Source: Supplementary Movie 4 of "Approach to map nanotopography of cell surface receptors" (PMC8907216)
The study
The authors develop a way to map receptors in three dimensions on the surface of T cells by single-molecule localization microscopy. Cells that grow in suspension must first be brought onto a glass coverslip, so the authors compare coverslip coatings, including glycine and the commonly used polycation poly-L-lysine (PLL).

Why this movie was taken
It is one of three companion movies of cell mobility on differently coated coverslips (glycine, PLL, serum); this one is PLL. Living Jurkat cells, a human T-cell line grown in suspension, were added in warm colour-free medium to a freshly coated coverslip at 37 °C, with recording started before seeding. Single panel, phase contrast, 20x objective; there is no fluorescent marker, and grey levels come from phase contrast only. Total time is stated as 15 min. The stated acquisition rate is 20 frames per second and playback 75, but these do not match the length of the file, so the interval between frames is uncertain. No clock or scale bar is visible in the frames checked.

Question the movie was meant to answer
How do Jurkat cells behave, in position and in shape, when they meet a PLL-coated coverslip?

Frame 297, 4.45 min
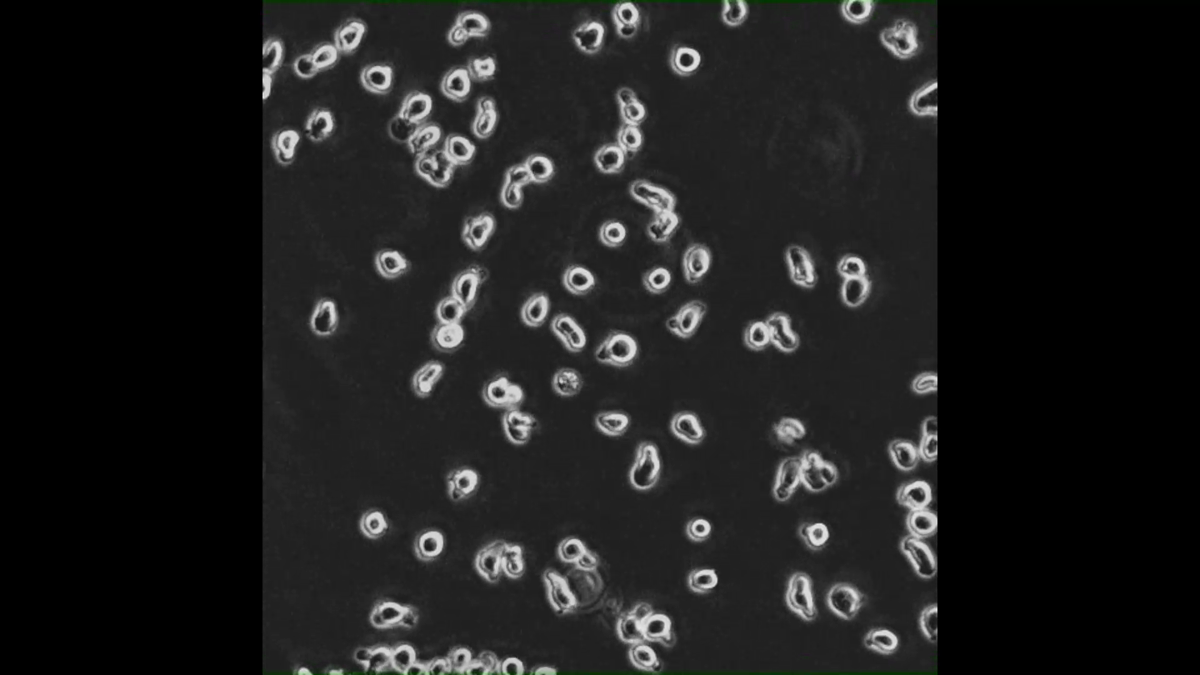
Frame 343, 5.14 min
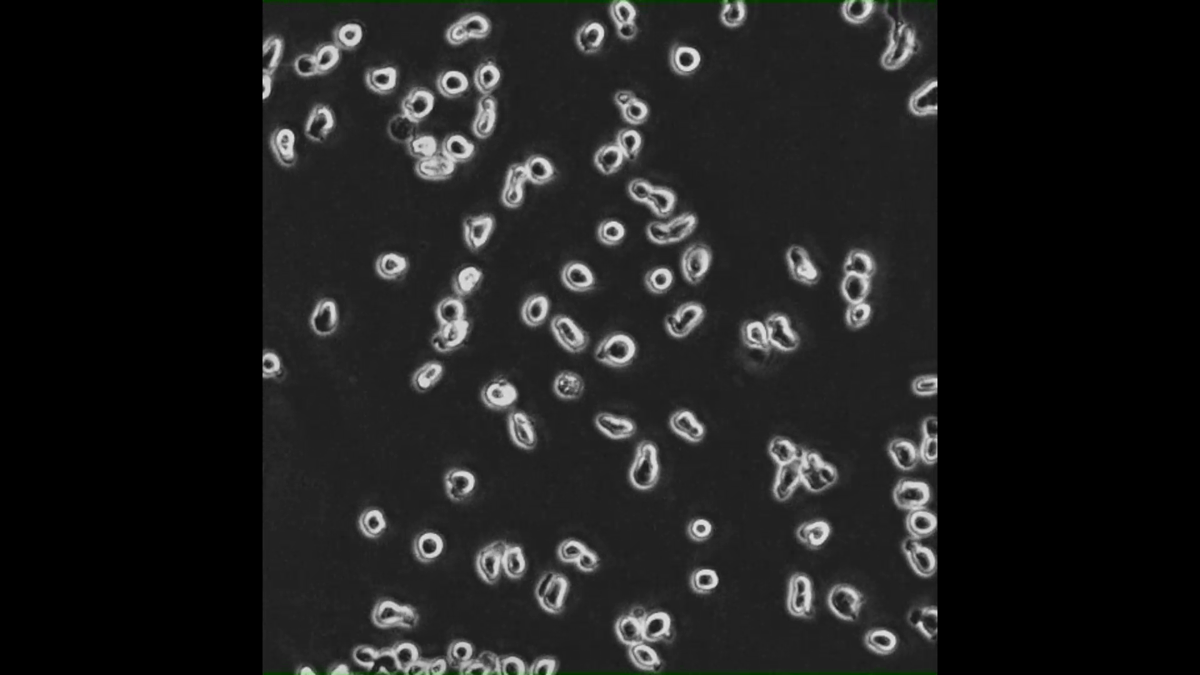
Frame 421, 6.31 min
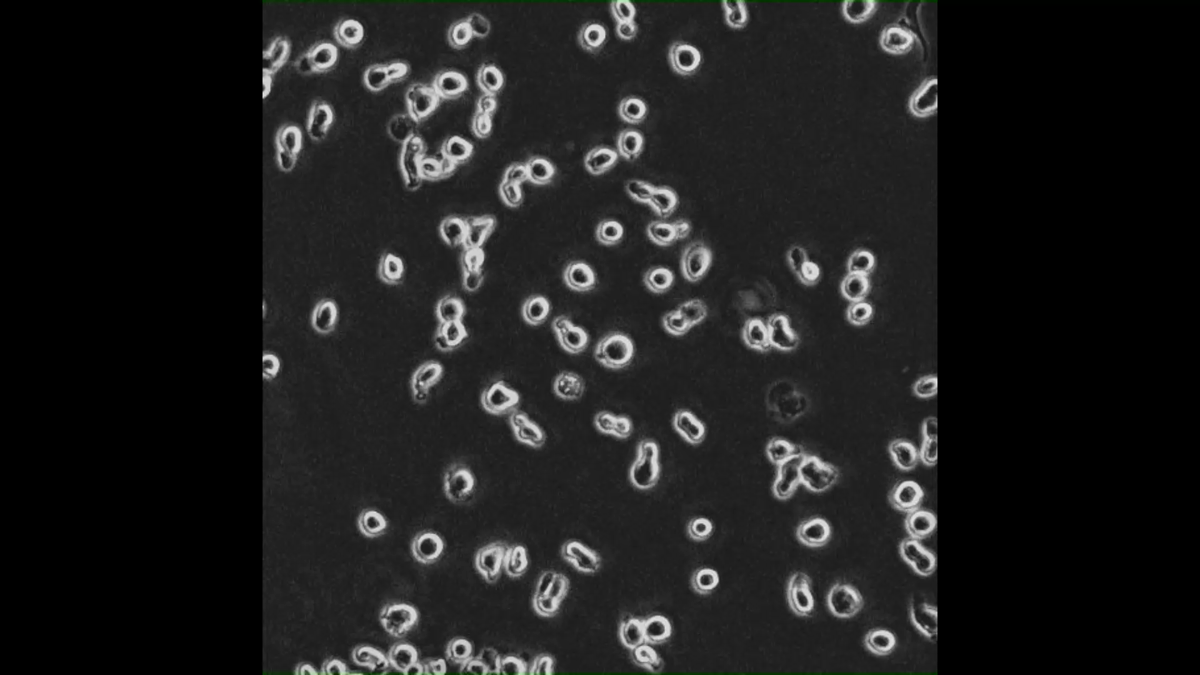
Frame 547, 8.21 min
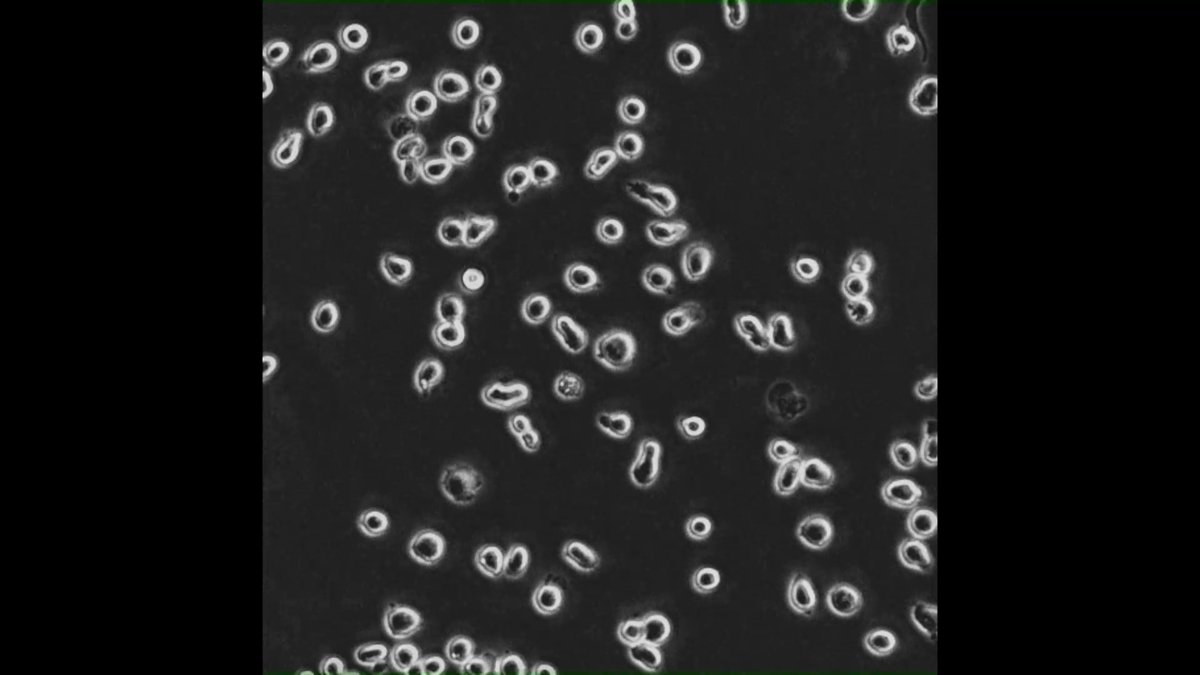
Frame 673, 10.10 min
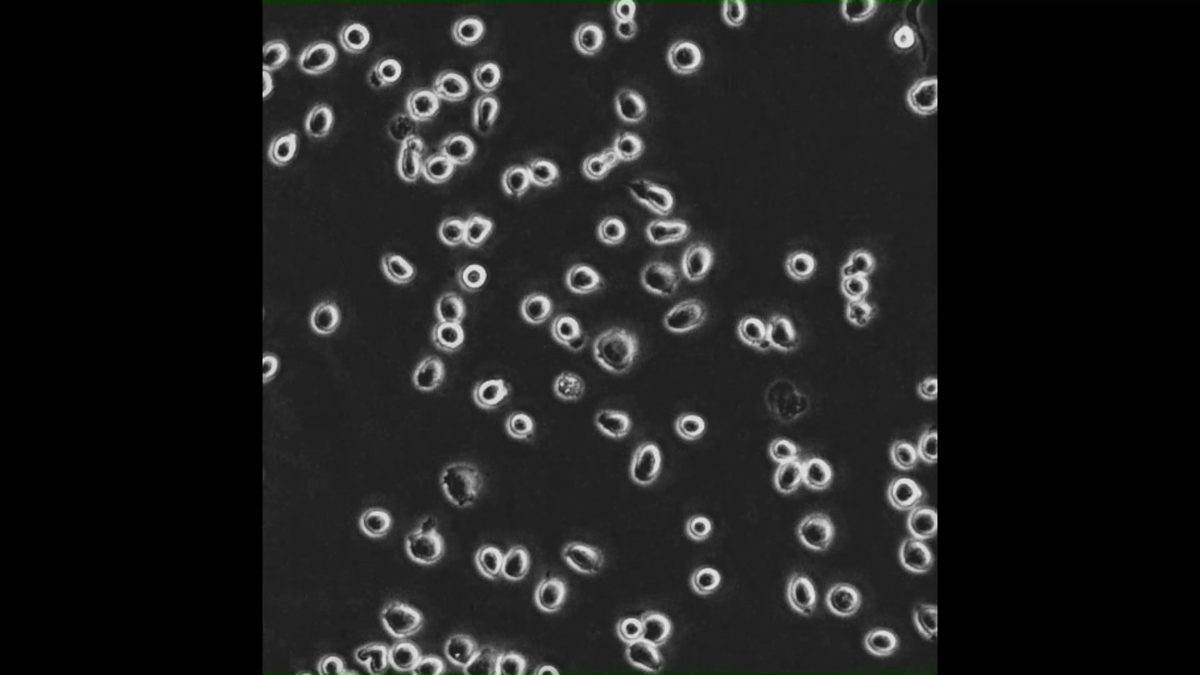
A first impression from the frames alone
Cells empty one end in place, leaving a pale footprint inside their old outline for minutes. The two-lobed cell's far lobe turns pale where it lies (about 6.3 min), becomes a ragged dark tail that lasts to about 11 min, and is then absorbed into a smooth spindle. Other cells gather into a bright ball at one end and leave a pale lobe within their former area. A bleb should extend beyond the old outline, and most retract sooner. Inference: actomyosin contraction drives cytoplasm out of a region whose membrane PLL still grips, so a cell outline on PLL could include nearly empty membrane. The companion movies show lobes on other coatings too, so PLL's role must be tested.

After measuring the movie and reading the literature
T cells leave pale lobes where bodies lay
Some T cells newly settled on coated glass draw their bulk to one end and leave a pale lobe within their earlier outline for one to five minutes; we followed three such cells closely on poly-L-lysine and saw similar lobes on glycine, but whether the lobes are thin or empty, and what causes them, is untested.

The cause is untested: there is no dye, inhibitor or lifetime comparison, and one movie per coating. What can be seen is modest. In 3 of 3 named Jurkat cells on poly-L-lysine, one end turns pale within the earlier outline and is later pulled in or refilled; in 2 of 3 the body first becomes a bright ball at the other end.

The column cell is the cleanest. Its lobe centre falls from 165-196 to 35-39 grey levels and returns to 188 when the body moves back. The two-lobed cell falls from 79-93 to background and keeps a ragged lobe for about 5 min. The long cell changes less at its centre, 49-55 to 32-33, though its rim fades from about 150 to 84. A fourth cell keeps a bright rim until late. Centres of intact cells are dark too, and one glycine lobe kept its rim, so the grey levels do not prove thinning and cannot show emptiness. Faint stages lasted 1.4-1.9 min in three cells.

Fourteen hand-picked lobes, 8 on PLL and 6 on glycine, lay inside the outline of 24-120 frames earlier (median 1.00, lowest 0.89; random directions about 0.3). Lobes already pale pass this test, so it shows persistence in place. The two-lobed cell's lobe area had itself been added by elongation about 3 min earlier, and was 0.91 covered just before it paled.

The behaviour is not unique to PLL. Glycine shows similar lobes, and coded scoring found them in 4/14 PLL, 5/14 glycine and 1/14 serum cells. PLL against glycine gives p=1.0, with too few cells to show equality; both against serum gives p=0.12, not significant. Adhesion as the holding agent is therefore a guess. I favour a shift of contents in a loosely held, weakly polarised cell (about 50%); an ordinary large bleb or protrusion that collapses is close behind (about 35%). Death is unlikely, as the named cells recover.

The authors told reviewers that glycine cells generate and collapse protrusions and that PLL cells do so less; Fig. 1 shows no lobes. I read only the captions of Supplementary Figs S1, S4, S5 and S17 and did not view Movie 2; no calls remain. The nearest opened paper reports blebbing in nocodazole-treated T cells, and bleb models give 1-2 min retraction. What is left as new is a description in a few untreated cells.

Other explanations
1) Ordinary large bleb or protrusion that extends, persists and collapses (about 35%). For: two-lobed cell's and G10's areas were added by elongation 3-4 min before; G12 was already pale when first seen; faint stages of 1.4-1.9 min in three cells fit published bleb retraction of 1-2 min; authors report protrusions generated and collapsed. Against: the long and column cells' areas were cell body earlier; the two-lobed lobe lasts about 5 min. 
2) Body lifts or rounds, so the lobe only looks pale (about 10%). For: bright ball resembles cells just landing; no height data. Against: lobe persists with its own, later ragged edge. 
3) Death or lysis (about 3%). For: about 20% dying cells on PLL at 10 min (Fig. 1g). Against: the named cells recover; but some glycine cells end spread and mottled. No viability dye here. 
4) Neighbour overlap, drift, splice, compression (about 2%). Against: no identical consecutive kept frames; neighbours stay in place. The column cell does touch neighbours.

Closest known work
Nearest: PMC2808253 (opened, passages): CCRF-CEM T cells show progressive blebs and no stable uropod after nocodazole, through RhoA/ROCK. Same: T cells with contractile lobes. Differs: drug-treated, chemokine-stimulated migrating cells. 
PMC9337749 (opened, passages): bleb inflation with retraction at the cell back, volume conserved; stable blebs need not retract. Differs: review, no coated-glass T cells in what was read. 
PMC4632591 (opened, passages): model; bleb expands 10-30 s, retracts over 1-2 min. Our faint stages are 1.4-1.9 min in three cells, about 5 min in one. 
PMC4328143 (opened, passages): stable-bleb polarity in zebrafish progenitors. 
PMC7028084 (opened, one Methods passage; abstract seen): blebbing in Arp3-depleted primary T cells. 
Left as new: only the description, in a few untreated Jurkat cells on PLL and glycine, of a pale lobe staying within the earlier outline.

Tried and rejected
Automatic lobe mask caught halo and neighbours: rejected. Dark-lobe detector missed lobes plainly visible, so its zeros were discarded. Uncoded sheets replaced by a coded set, whose blinding was imperfect because I recognised some cells and both sets share cells. Seven ambiguous rows (4 PLL, 1 glycine, 2 serum) were left out; counting them gives 8/14, 6/14 and 3/14, a smaller relative gap between PLL and serum (8 vs 3 instead of 4 vs 1). Corrected from my first draft: the fourth cell's 5 min, 'every lobe almost wholly inside', 'lasts 2-5 min', and PLL and glycine being 'equal'.

